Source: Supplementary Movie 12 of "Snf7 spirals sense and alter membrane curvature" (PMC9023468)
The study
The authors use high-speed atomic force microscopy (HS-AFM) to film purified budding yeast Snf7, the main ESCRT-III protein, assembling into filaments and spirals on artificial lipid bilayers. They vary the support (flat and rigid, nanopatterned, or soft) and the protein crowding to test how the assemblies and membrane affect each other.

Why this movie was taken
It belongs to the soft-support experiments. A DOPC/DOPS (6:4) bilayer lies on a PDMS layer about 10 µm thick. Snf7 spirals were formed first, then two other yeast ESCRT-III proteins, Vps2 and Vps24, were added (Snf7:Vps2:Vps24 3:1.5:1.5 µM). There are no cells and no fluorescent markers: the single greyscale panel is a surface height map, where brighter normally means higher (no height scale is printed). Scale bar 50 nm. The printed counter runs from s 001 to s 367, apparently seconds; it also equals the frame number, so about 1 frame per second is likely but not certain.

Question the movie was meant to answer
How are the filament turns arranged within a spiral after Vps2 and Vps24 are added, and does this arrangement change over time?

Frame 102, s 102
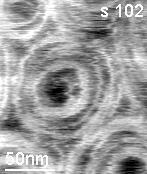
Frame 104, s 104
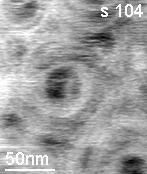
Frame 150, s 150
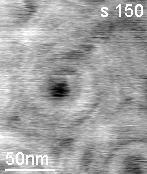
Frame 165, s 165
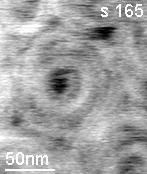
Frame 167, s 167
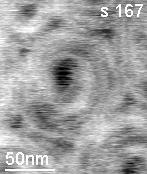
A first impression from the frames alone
One arc of the inner ring switches between two positions about 6 nm apart. Seen: the arc moves in at s 098, out at s 106, in at s 125 and out again at s 167. Each move takes about one second, with dwells from seconds to tens of seconds, and the other sides of the ring stay put. Inference: one strand or small bundle may exchange lateral contacts between the inner ring and the outer turns, so bridging would be reversible and local. The last outward move coincides with loss of the hook, so the arc and the inner end may be mechanically coupled.

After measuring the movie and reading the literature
Protein spiral arc flips between two positions
In one membrane-bound ESCRT-III protein spiral, one arc of the inner ring jumped inward by several nanometres, jumped back about 8 frames later and then jumped inward again (three jumps in one spiral); what drives this is untested.

What could not be tested comes first. There is no second resolved Snf7/Vps2/Vps24 spiral, no matched control without Vps2/Vps24, no strand-level resolution and no force series. Cause and mechanism are therefore open. Only movement is shown.

The movie shows one Snf7 spiral on a soft support after Vps2 and Vps24 were added. Three of the four reported moves of the upper inner arc are confirmed. A step detector given no event times ranks frames 106, 125 and 98 highest among 367; 167 is level with 258. Templates built from other frames a check of 8 frames 'in' at 98-105, 4 of 4 'out' at 106-109 and 4 of 5 'in' at 125-129. The mean crest radius goes from 29.1 to 22.4, 30.6 and 23.5 nm, and a groove opens where the crest was. Sharpness does not track the arc (r = 0.04), neighbouring spirals do not step at these times, and the surround does not jump.

Several results cut against the tidy picture. The displacement is about 9 nm at the top but only 1-6 nm to either side, so it is a local bulge rather than one fixed lane. The 'in' state weakens before 167. The rest of the ring stays put only at 98. At 106 the lower-left wall moves inward about 4 nm and the core rises; at 125 the core moves back. At 167 the left wall and core change most, so that is a rearrangement of the whole centre, and it cannot support coupling between arc and hook. Other sectors and neighbouring spirals show comparable steps at other times.

A strand or small bundle changing position is my leading reading (about 0.4), because the mean step is near the authors' 6.5 nm filament spacing and 98 is local. A sideways shift of the whole inner loop is nearly as likely (about 0.35). Buckling is less likely, since the core gets shallower at 98 and 125, but grey levels are not conserved and the display scale is unknown. The Snf7-only Movie 11 also contains abrupt changes, yet tracking there was too poor to count switches.

The paper states that paired and single filaments coexist and persist; Fig. 7e includes frames from both states without comment. It reports reversible out-of-plane snapping in another spiral. PMC6663469 proposes sliding of laterally bound strands. What remains new is small: three in-plane steps of one arc, in one spiral.

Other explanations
1) Sideways shift or deformation of the whole inner loop within the outer turns (about 0.35). For: opposite walls and core move together at 106 and 167; core moves with the arc at 106 and 125. Against: lower and right walls still at 98.
2) Out-of-plane tilt or partial buckling on soft PDMS (about 0.1). For: reversible buckling in Fig. 8e; grey budget not conserved. Against: core becomes shallower at 98 and 125 (minimum 14.8 to 22.6 and 11.8 to 20.9). It does deepen near the centre at 106 (level 80 to 33), though the core itself moved.
3) Image artefact: drift, sharpness, scan distortion, flattening or frame alignment (about 0.15). Against: r = 0.04, neighbours silent at these times, change limited in angle. Not excluded: the arc lies along the fast-scan lines, frames were software-aligned, and the display scale is unknown.
4) Tip pushing as the trigger: untested, compatible with any of the above.

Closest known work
Nearest, opened: PMC9023468 (source paper). Same sample and method; reversible two-state snapping of the innermost ring, but out of plane and of the whole ring, in other spirals; for this spiral it reports persistence of pairing. Left as new: 3 in-plane steps of one arc in one spiral.
PMC6663469, opened (passages): Vps24/Vps2 induce lateral bundling with Snf7, and sliding of laterally interacting polymers is proposed. Same idea; no real-time arc switching in the passages read.
Not opened, search listing only: PMC7260168, PMC7438092, PMC8143795, PMC9612822 (bundled or double-stranded filaments, staged polymer models).
Six searches listed no report of reversible in-plane arc switching; papers outside the open collection could not be checked.

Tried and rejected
Sharpness as cause: r = 0.04 for the arc, and the step precedes the sharp frames. Global drift or splice: no step in surround or neighbours at these times. Frame 167 as the same switch: rejected. Cross-correlation shifts of the upper sectors at 106 and 125 hit the search limit (about 10 nm) or correlated poorly (0.30), so they are not used. Mass transfer: not conserved, inconclusive. Vps2/Vps24 specificity through Movie 11: failed as a control. Dwell kinetics: not fitted, only two 'in' dwells.

